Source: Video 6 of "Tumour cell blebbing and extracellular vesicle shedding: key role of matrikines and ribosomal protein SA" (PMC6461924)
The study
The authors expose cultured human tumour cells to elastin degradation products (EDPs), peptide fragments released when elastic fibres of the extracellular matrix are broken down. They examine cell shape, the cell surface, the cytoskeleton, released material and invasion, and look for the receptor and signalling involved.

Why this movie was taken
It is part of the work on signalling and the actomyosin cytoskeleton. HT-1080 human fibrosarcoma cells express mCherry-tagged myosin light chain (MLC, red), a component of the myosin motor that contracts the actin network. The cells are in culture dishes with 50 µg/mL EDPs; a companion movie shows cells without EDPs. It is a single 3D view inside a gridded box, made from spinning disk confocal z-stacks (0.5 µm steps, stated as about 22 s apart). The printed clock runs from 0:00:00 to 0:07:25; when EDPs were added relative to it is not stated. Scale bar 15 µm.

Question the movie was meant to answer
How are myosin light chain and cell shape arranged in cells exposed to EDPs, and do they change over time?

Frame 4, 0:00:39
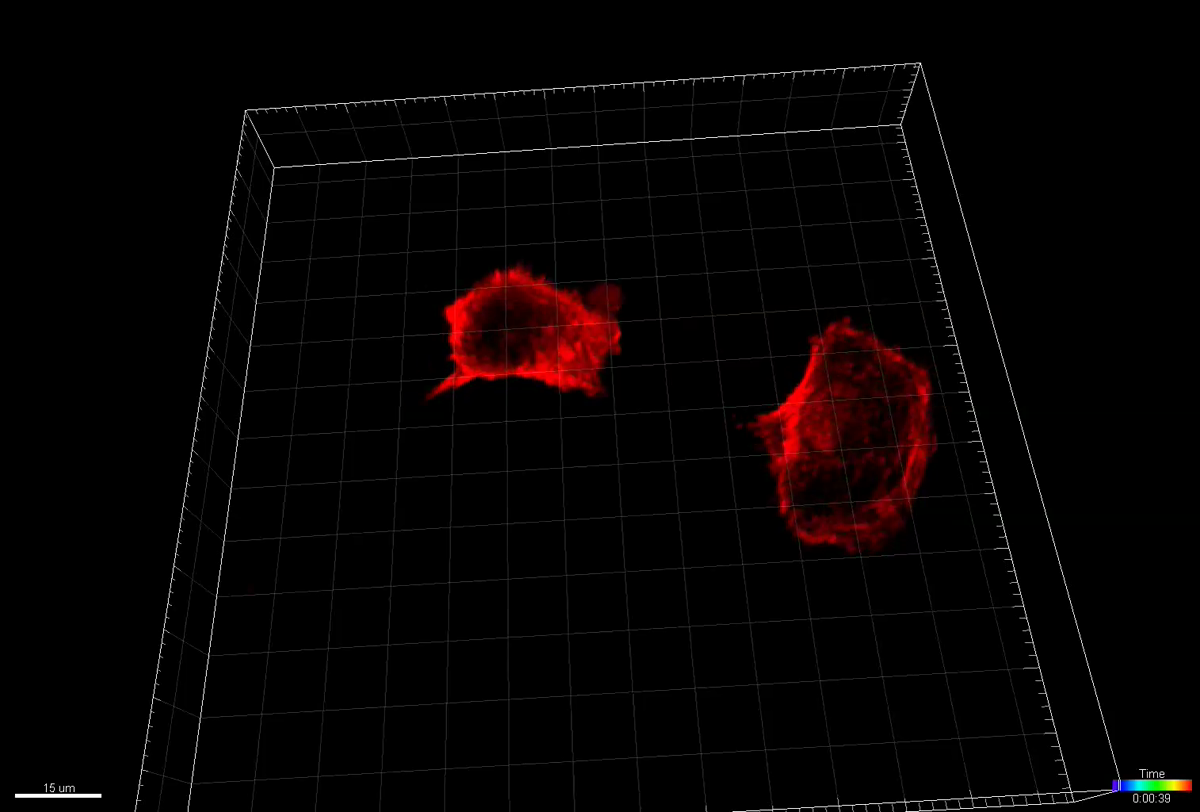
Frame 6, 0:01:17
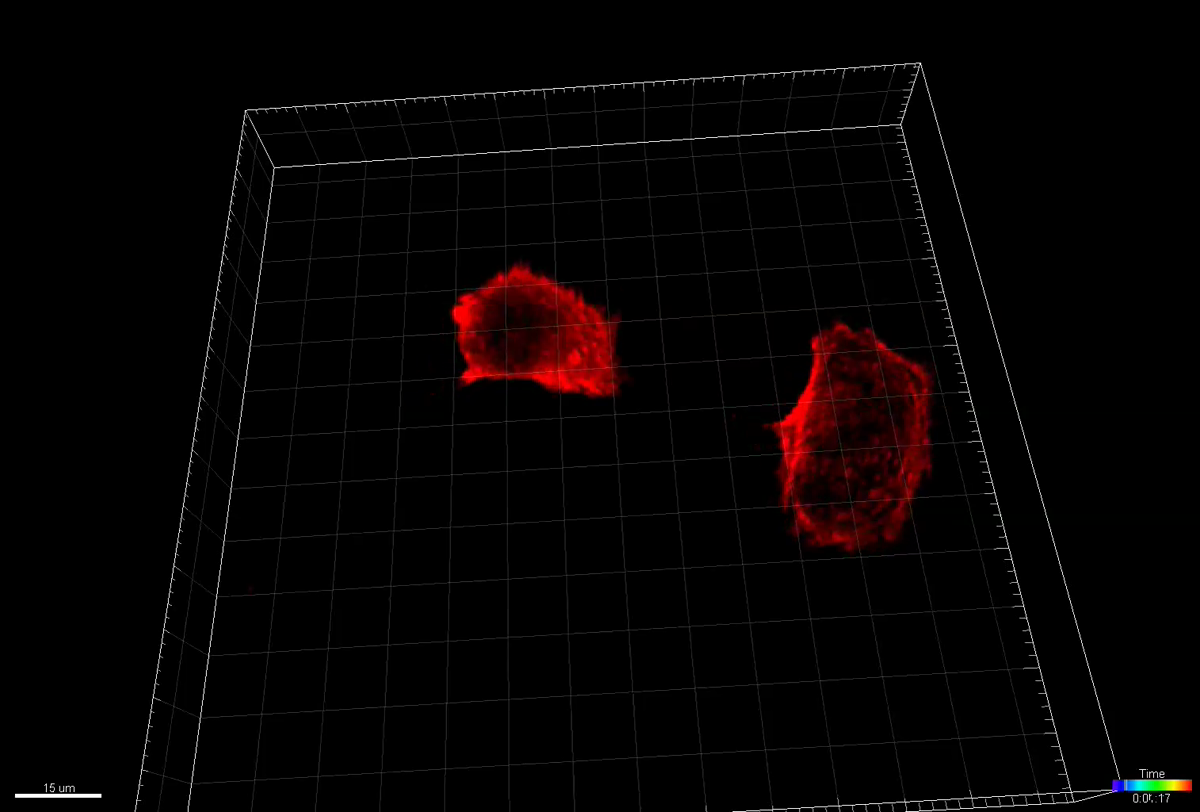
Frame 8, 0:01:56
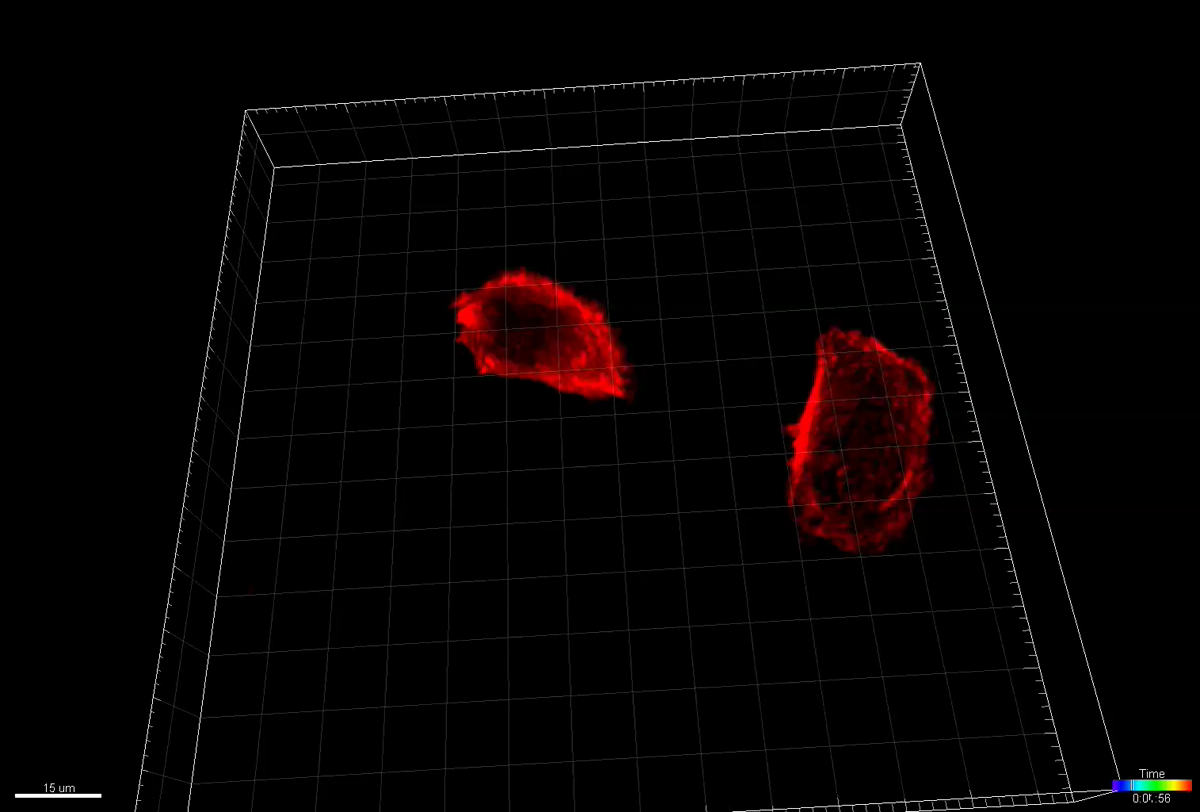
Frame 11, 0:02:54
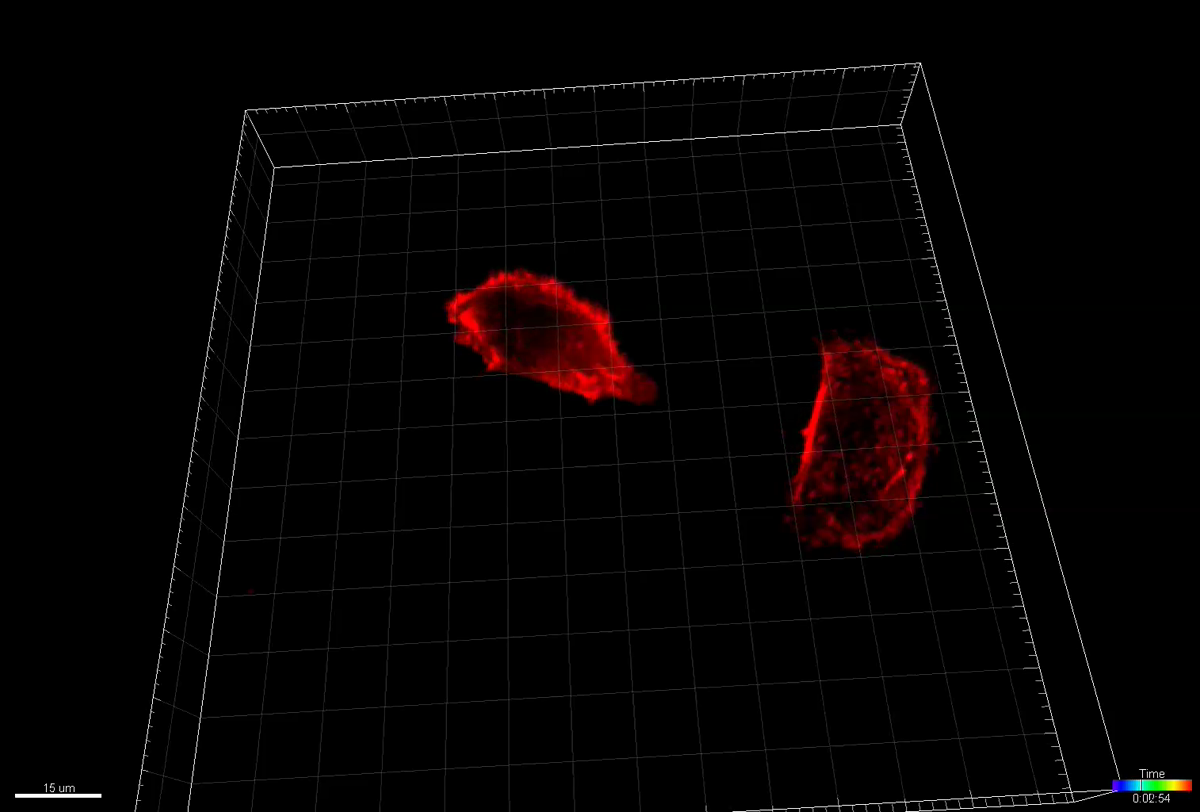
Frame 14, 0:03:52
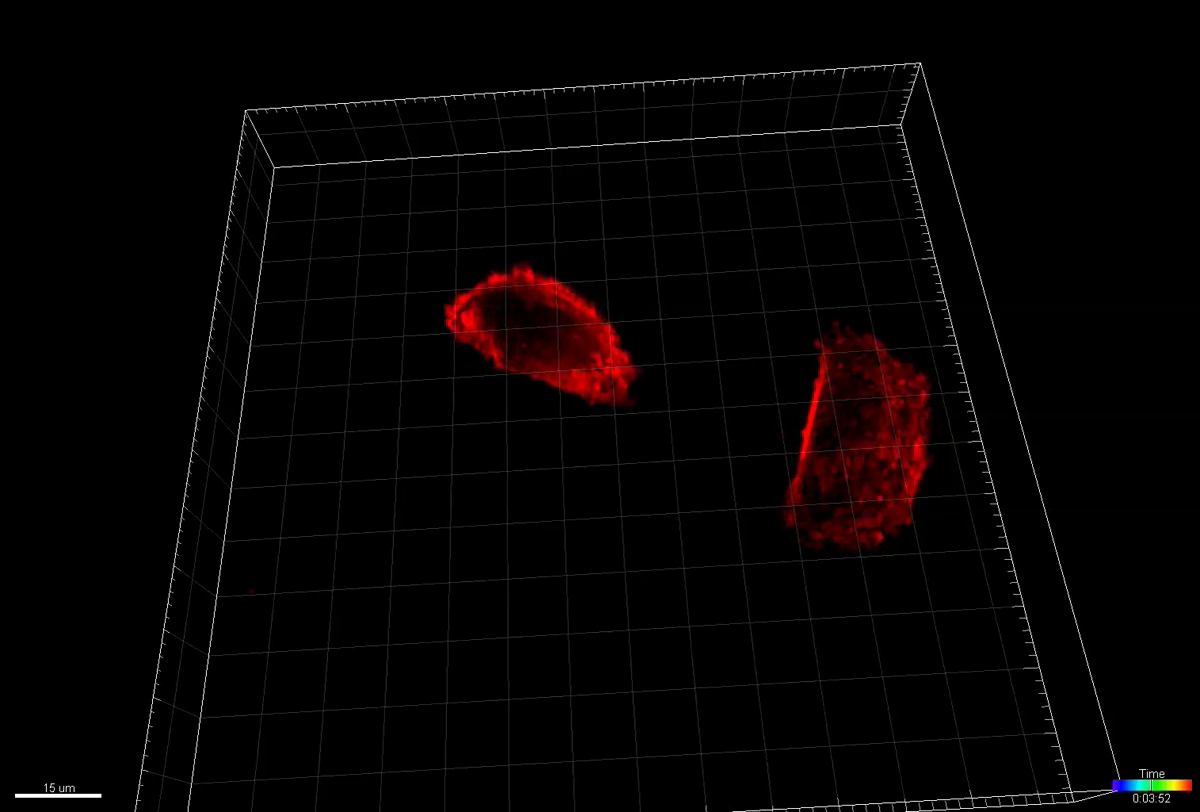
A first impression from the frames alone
Brief dim bulges recur at two corners of one pole, in the order upper, lower, lower, upper. Seen: bulges with little MLC stand at the upper shoulder (0:39), lower corner (2:54), lower corner (4:31) and upper shoulder (5:10). None of comparable size appears at the tailed rear or along the smooth sides in this period. Known: blebs start where the cortex is weak or its membrane attachment fails, and they relieve pressure locally. Inference: the two corners may be lasting weak points, perhaps where the edge is sharply curved, where adhesions end, or where membrane-cortex linkers such as ezrin are scarce. A single vent that resets would not give this order. The last interval (about 40 s) is much shorter than the earlier ones (about 2.3 and 1.6 min), so activity may speed up before the pole collapses. Four events in one cell cannot establish a rhythm.

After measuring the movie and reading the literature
Brief surface bubbles favour one end of cell
One tumour cell exposed to elastin fragments pushed out four short-lived surface bulges, all from the same end, but four bulges in one cell cannot show that the end has two lasting weak spots or a rhythm.

In one of the two cells in this movie, all four bulges named by the first reader are real. They are dim and rounded, stand out from the end facing the larger cell, and are gone in the next image. A detector that keeps only area absent before and after recovers them in the stated order: upper at frame 4, lower at 11, lower at 16, upper at 18. They reach about 2 to 4 um and carry about half the myosin signal of adjacent body. Nothing of this size appears at the rear, on the smooth sides or on the companion cell in that period.

Whether two lasting weak points cause this could not be established. The needed markers (membrane, actin, ezrin, adhesions), faster sampling and more cells do not exist here. The test that could be run, repeat sites beyond chance within the pole, did not support it: random points on an edge this short make two such pairs in about a fifth to a quarter of trials.

Other measurements also go against the two-corner picture. The two upper bulges are about 4 um apart; only the lower two coincide. At frame 19 a further lower-corner bulge appears together with one on the lower side. At a stricter threshold a small bulge also stands mid-pole at frame 4. Myosin at the rim beforehand was average. Sharp convexity, which the sites do show on a biased measure, would disfavour blebs in a Dictyostelium model. Three intervals cannot show acceleration, and bulge size fell.

Preference for one end is better supported but still weak: p = 0.035, tested after looking. In one cell of Video 2, 16 of 17 large bulges map to the left part of the outline when assigned to the nearest edge point, but only 13 or 14 by their own centres, and I chose that part by eye. Same-spot return beat chance over the whole outline (p = 0.007) but not within that part (p = 0.13). Smaller bulges were spread more widely.

The source paper reports fragment-induced blebs lasting 48 +/- 18 s, forming over the entire surface, larger on the outline, and switching position. Ours were briefer than that mean. Figs. 1 and 3 were viewed; Fig. 3d has one myosin snapshot per condition. Figs. 2, 4-6 and the supplementary figures were not opened. HT1080 cells blebbing from one vimentin-poor side are already published, so what remains new is one more example, in one fragment-treated cell.

The likeliest account is ordinary reversible blebs from one bleb-prone end. That they are membrane blebs is inferred from shape and speed; why this end is prone is untested.

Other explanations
1. Two lasting local weak points (curvature, adhesion ends, few ERM linkers), about 10%. For: the lower pair coincide; nearest outline is strongly convex (80th-100th percentile), though that measure takes a local maximum and is biased. Against: pairing within the pole is not beyond chance; upper sites are 4 um apart; frame 19 and the mid-pole transient add other sites; rim MLC before the four events is average (46th-53rd percentile). Adhesions and ERM were not imaged here.
2. Actin-filled lamellipodia or ruffles, about 12%. For: several lower-corner bumps (frames 4-8) persist as cell edge; no marker excludes it. Against: rounded outline and loss within one frame for the four. The brighter rim at frame 18 fits a bleb cortex but also a shell seen in projection.
3. Rendering, z-sweep or threshold artefact, about 3%. Against: three of four pass all thresholds; companion cell quiet in the same volumes. For: frame 18 depends on threshold.
4. Acceleration before collapse: not testable from three intervals (about 135, 97, 39 s); bulge area falls from 785 to 233 px. Top view hides bulges over the cell body.

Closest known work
Nearest opened: PMC10778383 (passages). HT1080 cells with blebbing at one side, at the edge depleted of vimentin. Same: cell line, one-sided blebs. Differs: CK-666 in the live example; no order of sites in the passages read. Left as new: only that one EDP-treated cell does this, with MLC labelled.
PMC6461924 (source, opened): same cells and treatment; no site map in the parts read.
PMC5532237 (passages): Dictyostelium bleb sites; concave regions favour blebs, convex regions disfavour them, plus a talin gradient. Differs in organism and confinement; its curvature rule goes against sharply convex corners.
PMC12699424, PMC9037949, PMC5709380: abstracts or openings only in search results, not opened; linkers, myosin clusters and cortex weakening in bleb initiation.

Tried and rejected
Rhythm or acceleration: too few events. Pairing within the pole: 21-25% by chance. Requiring the tighter pair also within 6 px: 11-14%. Low rim MLC beforehand: not seen. Curvature: biased, not decisive. Site memory in Video 2: p = 0.13; the looser event list was too noisy. Companion cell: none of comparable size, while the detector finds the four visible cases. Control Video 5: hits mostly in the dim cell, consistent with flicker; one in a bright cell only at threshold 30 (116 px, frame 15) was not seen as a bulge by eye.

